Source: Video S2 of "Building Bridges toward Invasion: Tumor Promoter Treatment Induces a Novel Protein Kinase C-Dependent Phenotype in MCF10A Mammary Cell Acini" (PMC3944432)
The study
The authors grow MCF10A cells, which are immortalized but nontumorigenic, on growth factor reduced Matrigel, where they form spheroid structures called acini, each developing from a single cell. They ask what the tumor promoter TPA, a direct activator of protein kinase C, does to these acini as a model of epithelial tissue.

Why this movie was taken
It is the treated half of a live-imaging pair; Video S1 is the control. Cultures were fed on day 4 after plating with 10 nM TPA. Imaging began about 1.5 h later and continued for approximately 24 h, one image every 10 min (144 frames). Single panel, grayscale transmitted light, 10X phase objective (0.5 NA), 37°C, 5% CO2; no fluorescent marker. Fields were captured at three z positions 25 µm apart; which plane is shown is not stated. Acini lie at different depths, so some are out of focus. No clock or scale bar is printed.

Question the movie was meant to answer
How do individual acini look and behave during roughly the first day after TPA is added, and does this differ between acini?

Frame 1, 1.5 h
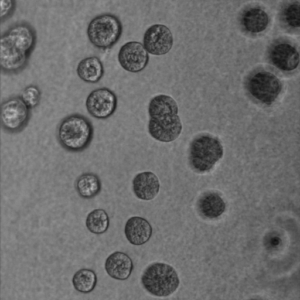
Each sphere is an MCF10A acinus, a small ball of breast epithelial cells grown over four days from one founder cell on Matrigel. From other work, E-cadherin junctions hold the cells together, while integrins bind the outer cells to laminin-rich matrix, giving them a basal side and restraining their motility. At day 4 acini are typically still solid and dividing, since the centre hollows out later. TPA mimics diacylglycerol and directly activates conventional and novel protein kinase C isoforms, which can remodel actin, junctions and matrix adhesions and drive ERK signalling. The experiment asks whether that signal upsets this architecture, and whether all acini respond alike.

At 1.5 h the acini are still compact and cohesive. Those in focus have smooth, rounded borders, with individual cells only faintly resolved inside and no protrusions or escaping cells. PKC is probably already active, as TPA acts within minutes, but no gross disruption is evident; without a pre-treatment frame, subtler early changes can't be excluded. Acini already vary in size, probably reflecting different proliferation histories, and a two-lobed pair shares a broad contact, suggesting neighbours that grew together. Bright or dark appearance mostly reflects depth relative to focus, so it should not be read as cell health.

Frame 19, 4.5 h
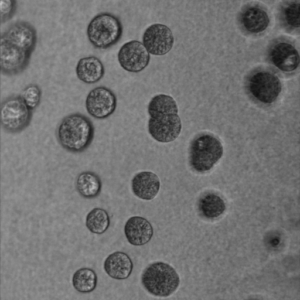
The acini are still holding together 4.5 h after TPA: none has burst, spread or released cells, and the focused ones keep smooth, continuous outlines. PKC activation has therefore not yet visibly overcome cell–cell adhesion or the outer cells' attachment to matrix. If TPA is going to disrupt them, it probably needs slower steps first, such as ERK-driven gene expression, junction turnover or protease secretion.

The acini are not static inside. Their internal texture reorganizes from one time point to the next while the spheres barely move, so cells are probably shifting, dividing or rotating together within an intact boundary. Untreated MCF10A acini are known to rotate, so this need not be a TPA effect, and single cells cannot be followed here.

In the two-lobed pair, a clear, straight interface now separates the lobes, suggesting two abutting acini that have not mixed, although a small focus change could also sharpen it. No acinus yet stands out as a distinct responder.

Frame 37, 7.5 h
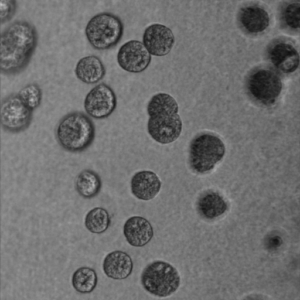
A few acini are starting to lose their even, rounded boundary, the first hint that they may not all respond alike. One in the left-hand column draws out a blunt point toward the acinus above it between about 6.5 and 7.5 h, and a darker, less focused one has become angular on one side. No cell has left either acinus. Outer cells are probably pushing outward locally or loosening their grip on neighbours or matrix, as PKC-driven actin and adhesion remodelling could allow. A division near the surface or collective rotation could also deform the outline, and neither point is yet a proven protrusion.

Most focused acini stay round and cohesive, and several are slightly larger in cross-section than at 1.5 h, by roughly 5–10%, consistent with growth or mild spreading, while their interiors keep rearranging.

The straight interface in the two-lobed pair fades by about 6 h although the cleft remains. Cells may be rearranging across the contact, or the boundary may simply have tilted out of view, so its fading alone does not show that the two acini have mixed.

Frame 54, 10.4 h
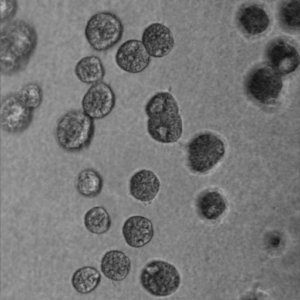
Several acini now look less sealed at their surface, and the outer cells are probably starting to probe the matrix. By 10.4 h a fine spike rises from the top of the two-lobed pair, a faint extension lies between that pair and the large darker acinus, and tiny irregularities fringe the underside of the acinus below the pair. PKC-driven actin and adhesion turnover could produce such protrusions, but debris could mimic the smallest, and no cell has left.

Acini are also starting to join. The blunt point in the left-hand column reached the acinus above by about 8.5–9.4 h, then broadened into a contact; that acinus now also touches the larger one below. The smallest acinus at the bottom draws a point toward its neighbour by 10.4 h, and two dark, unfocused acini at the field edge, separate at first, close the gap between them, though overlap at different depths could look similar. The darker, angular acinus instead rounded up again, so its corner was transient.

The interface in the two-lobed pair is visible again at about 8–9 h, so the lobes probably remain distinct. Pale areas persist in both, the upper one enlarging from about 8 h. That outlasts a typical mitosis, so local fluid accumulation or cell rearrangement is likelier, though lumen formation is unproven. Many neighbours remain round and smooth.

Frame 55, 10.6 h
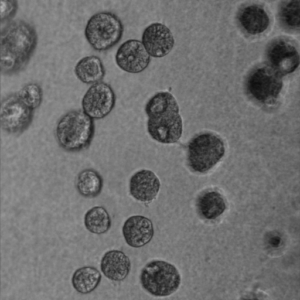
The outer cells of a few acini are probably extending and retracting fine protrusions into the matrix. Over these ten minutes the faint extension between the two-lobed pair and the large darker acinus sharpens into a thin strand that nearly or fully spans the gap. Which acinus sends it, and whether it is a cell process or matrix pulled taut between them, cannot be told here. The fringe beneath the acinus below the pair also changes shape and spreads a little along its edge. That favours active membrane over inert debris, though one interval is thin evidence. The spike on top of the pair persists.

The acini in the left-hand column keep their outlines and contacts while their internal texture changes, so cells are still rearranging, or rotating together, inside an intact boundary. No cell has left any acinus, and most surfaces remain smooth, so any loosening is still local to a few acini.

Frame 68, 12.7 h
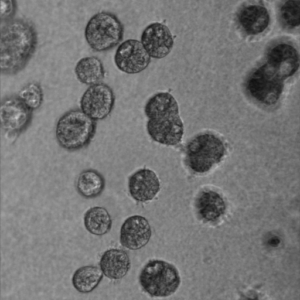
Outer cells on many more acini now appear to be extending thin protrusions into the matrix, so the response is spreading across the culture, though unevenly. The acinus below the two-lobed pair, fringed only underneath before, bears spikes on its top too by about 12.4 h. Fine projections also appear on the upper touching pair, on an acinus near the bottom and around several darker acini, while a blurred acinus at the left edge sends out a tapered process. Their spread to new acini makes debris unlikely. PKC-driven actin assembly and adhesion turnover could explain them; in other work, MCF10A acini pierce their basement membrane with actin microspikes that need no proteolysis (PMC8394122).

Neighbours are also joining into a lower chain. The smallest bottom acinus meets the spiny acinus beside it by about 11 h, and the acinus above that one becomes oval and tapers down onto it between about 11.4 and 12.4 h, so cell-to-cell contact accompanies the probing. The strand from the two-lobed pair to its darker neighbour thickens into a ragged bridge, favouring cell processes over taut matrix alone.

The lower lobe's pale area shrinks while another opens in an upper acinus from about 11.6 h, suggesting changeable spaces or cell rearrangement rather than stable lumens. Several small acini stay smooth, and no cell has clearly escaped.

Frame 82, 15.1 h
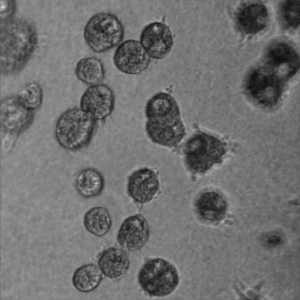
The most responsive acini are moving from fine spikes to whole-body deformation, so their outer cells are probably now gripping and pulling on matrix rather than just probing it. The large darker acinus beside the two-lobed pair becomes angular by about 13.6 h and stays so, with processes at its corners and the ragged bridge still in place. Unlike the corner that rounded up earlier, this shape has held for about 1.5 h. PKC-driven adhesion turnover plus actomyosin tension at anchored tips could produce it.

The acinus below the pair lengthens its lower spike until, by about 14.3 h, it nearly or fully reaches the next acinus. That acinus was already oval from its contact with the lower chain, but its rounded top now draws toward the spike by about 15.1 h. Because the point forms after the spike arrives, pull through the spike or shared matrix is a simpler reading than attraction at a distance. The left-edge process also lengthens, and small spikes begin to show under the middle acinus of the left-hand column.

The pale area that has persisted in the pair's upper lobe takes on a ring-like profile from about 14.3 h: a vacuole, small lumen or rounded cell. Some small acini stay smooth, and no cell has clearly detached.

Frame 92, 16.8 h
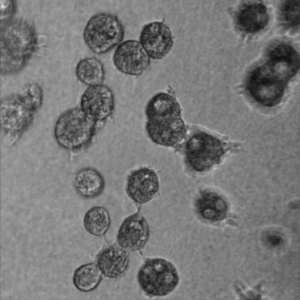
Neighbouring acini are becoming mechanically linked, with outer cells probably anchoring processes on one another or on shared matrix and pulling. The spike below the two-lobed pair becomes a taut bridge by about 15.9 h, and both acini it joins now taper toward it, which strengthens the case for traction. A thin strand spans the gap between the lower chain and a small, previously smooth acinus from about 15.8 h, while that acinus is still round; it draws to a point on the strand only by about 16.1–16.3 h. It may therefore have been caught and pulled by its neighbours rather than having sent a process of its own, and which side built the strand is unclear. Another strand nearly or fully links the oval acinus to the large bottom one.

The angular acinus tightens its contact with the pair and lengthens the opposite process, but its lower corner retracts and rounds. Its anchorage is therefore being redistributed, and its shape is less fixed than I implied.

Several rounded pale profiles now show in the bottom acinus and a darker one: vacuoles, small lumens or rounded cells, though focus may sharpen them. No cell has clearly detached.

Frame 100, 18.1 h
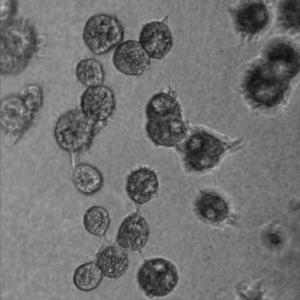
Outer cells are now probably pulling whole acini together rather than just reaching between them. The process beneath the middle acinus of the left-hand column lengthens until, by about 17.3–17.4 h, it nearly or fully reaches the small smooth acinus below. That acinus had held still for hours, but it starts to move as the process arrives and by 18.1 h has shifted toward it by roughly a tenth of its own diameter, becoming slightly oval. The small acinus below it stays in place, so field drift is unlikely. Actomyosin contraction along the anchored process could produce this, as could tension through shared matrix. Because the small acinus shows no clear process of its own, it may be responding passively to its neighbour's pull.

Existing links in the lower chain persist, while the spike on the upper touching pair and the outer process of the angular acinus lengthen. The joined pair of dark acini at the field edge gains a denser fringe underneath. Several pale profiles in the bottom acinus fade, which argues against stable lumens there, although focus may contribute. No cell has clearly detached.

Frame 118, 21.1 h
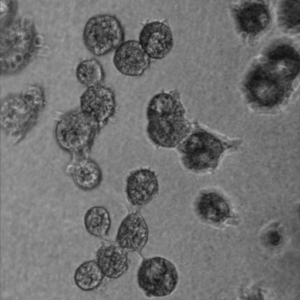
Outer cells are consolidating their links between acini, with thin processes multiplying and widening into broader bridges rather than snapping. The single process from the middle acinus of the left-hand column to the small acinus below gains parallel strands by about 19 h and becomes a broad, stranded neck by 21.1 h. Over the same time the small acinus keeps moving, and is now about a quarter of its diameter closer than at 17 h. More cell material is probably entering the bridge, with actomyosin tension closing the gap. A ragged protrusion lies on the small acinus's flank from about 19 h, so my passive reading is less secure, though it could belong to the neighbour.

Below the two-lobed pair, the taut bridge gains a second strand by about 18.6–19.1 h and persists as a broader, web-like link. On the upper touching pair, the long spike gives way to several short ones, so protrusions still turn over.

The lower lobe's pale profile vanishes by about 19.1 h, whereas the pale area already present in that upper touching acinus becomes more distinct and the one in the upper lobe holds. Some of these spaces are therefore fleeting, while others last for hours, as a vacuole or early lumen could. No cell has clearly detached.

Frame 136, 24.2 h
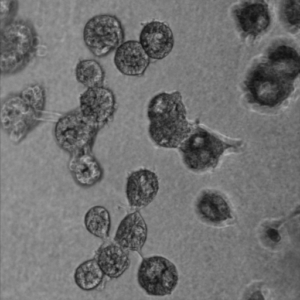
Outer cells are now probably extending links over longer gaps while contraction shortens existing ones, joining separate acini into a tensioned network. The short spikes on the large acinus of the left-hand column are replaced by parallel strands that span the gap to the blurred left-edge acinus by about 22.6 h and persist. Which acinus built them is unclear. A small, dark, isolated acinus stretches toward a long process that reaches the field edge by about 23.7 h.

Below the two-lobed pair, the web-like link shortens and narrows as both acini taper into it. The small acinus at the foot of the left-hand column moves closer still, but more slowly than before, and its flank protrusion merges into its outline. Both changes are consistent with actomyosin pulling cells inward against growing resistance.

Protrusions still turn over: the isolated acinus beside the lower chain exchanges several processes for one blunt point. The largest upper acinus has sent out no long process, but it is no longer round, with a blunt corner facing the head of the left-hand column. About a day of PKC activation therefore leaves responses uneven in degree, and no cell has clearly detached.

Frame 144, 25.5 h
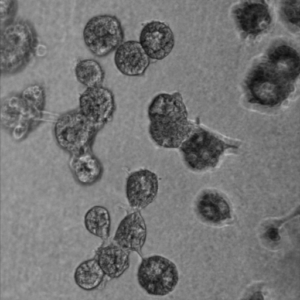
The linked acini have settled into a slow, tensioned state: over this last 1.3 h existing connections mostly persist while outer cells keep turning over fine protrusions. The strands to the left-edge acinus, the link below the two-lobed pair and the bridge to the large bottom acinus all hold, and the acini they join stay tapered, so contractile pull and anchorage are probably near balance. The small acinus at the foot of the left-hand column still creeps slightly toward its neighbour.

The acinus below the pair grows a new fine spike by about 25 h, while spikes on the upper touching acinus shorten. The angular acinus's outer process ends in a clearer fork.

The pale profile in the angular acinus fades, whereas the long-standing pale area in the pair's upper lobe spreads, that in the upper touching acinus persists, and profiles multiply in the bottom acinus. Short-lived and lasting spaces therefore coexist, and none is a proven lumen. The largest upper acinus keeps its blunt corner but has no long process, and no cell has clearly detached: the uneven response seen here is protrusion and linkage, without visible single-cell escape.

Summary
MCF10A acini are cohesive epithelial balls, normally maintained by cell–cell junctions and matrix adhesion. TPA directly activates protein kinase C, which can remodel actin and both kinds of adhesion. From 1.5 to about 6 h the acini stayed rounded and smooth while their interiors rearranged, so gross architecture survived the early signal. Outlines began to deform by 7.5 h, and the first neighbours touched at about 8.5–9.4 h. Fine protrusions appeared on a few acini by 10.4 h and on many by 12.7 h, making active probing by outer cells likelier than debris; meanwhile a lower chain of acini came into contact between about 11 and 12.4 h. By 15.1 h one acinus was angular and others were tapering. From about 14 to 18 h, processes bridged more neighbours. A small acinus that had held still began to move at about 17.3 h, as its neighbour's process reached it, and came about a quarter of its diameter closer by 21.1 h, then slowed; actomyosin tension through processes or shared matrix probably pulled it. From 21 to 25.5 h, links broadened, shortened or persisted while finer protrusions turned over. The clearly focused acini meanwhile enlarged by roughly 20–60% in cross-section, so they probably kept growing. No cell clearly detached, so the movie shows protrusion and linkage of intact groups without visible single-cell escape.

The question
The movie answers this partly. It clearly shows acini passing from smooth spheres (1.5 h) through local protrusion and first contacts (8.5–12.7 h) to deformation (15.1 h) and pulling together (18.1 to 25.5 h). It also shows that acini differ in degree: the angular acinus and lower chain changed strongly, a small acinus near that chain stayed smooth until a strand reached it at about 16 h, and the largest upper acinus formed only a blunt corner and sent out no long process. The control movie sharpens the comparison. Most untreated acini stayed round and smooth for the whole day, but two neighbours tapered toward each other from about 10.6 h, were joined by about 14 h, and one bore a tuft of spikes. Tapering and bridging are therefore not unique to TPA; what sets the treated field apart is how many acini sprout spikes, deform and link. With one field each, and with acini closer together in parts of the treated field, that difference is suggestive rather than measured. One optical plane hides protrusions above or below it. Junctions, matrix degradation and signalling were not visible.

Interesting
1. Most protrusions appeared hours after dosing, although PKC activation takes minutes. New gene expression could be needed, but the control's first process also appeared at about 10.6 h, so feeding or culture age may set part of the timing. The delay is fairly clear, its cause a guess. Test by timed inhibition of PKC, ERK, transcription or metalloproteinases, and by adding TPA at a different time from feeding, with imaging from before treatment.

2. Several acini taper toward neighbours, and one moves toward its partner as soon as it is reached. In other work, MCF10A acini pierce basement membrane with non-proteolytic microspikes and then pull through myosin II (PMC8394122), which would fit spikes first and traction later. I am moderately confident of traction but less so of directed attraction, since some processes point into open matrix. Test with embedded beads, laminin imaging, laser cutting of bridges and myosin inhibition.

3. Pale rounded spaces inside acini differ in lifetime: some come and go within hours, while those in the two-lobed pair's upper lobe (from about 8 h) and the upper touching acinus (from about 15 h) last to the end. They could be vacuoles, macropinosomes, early lumens or rounded cells. Confidence is low: focus contributes, and one acinus had such a profile at 1.5 h, so TPA may not cause them. Test with fluorescent dextran, membrane and apical markers, and confocal stacks compared with controls.

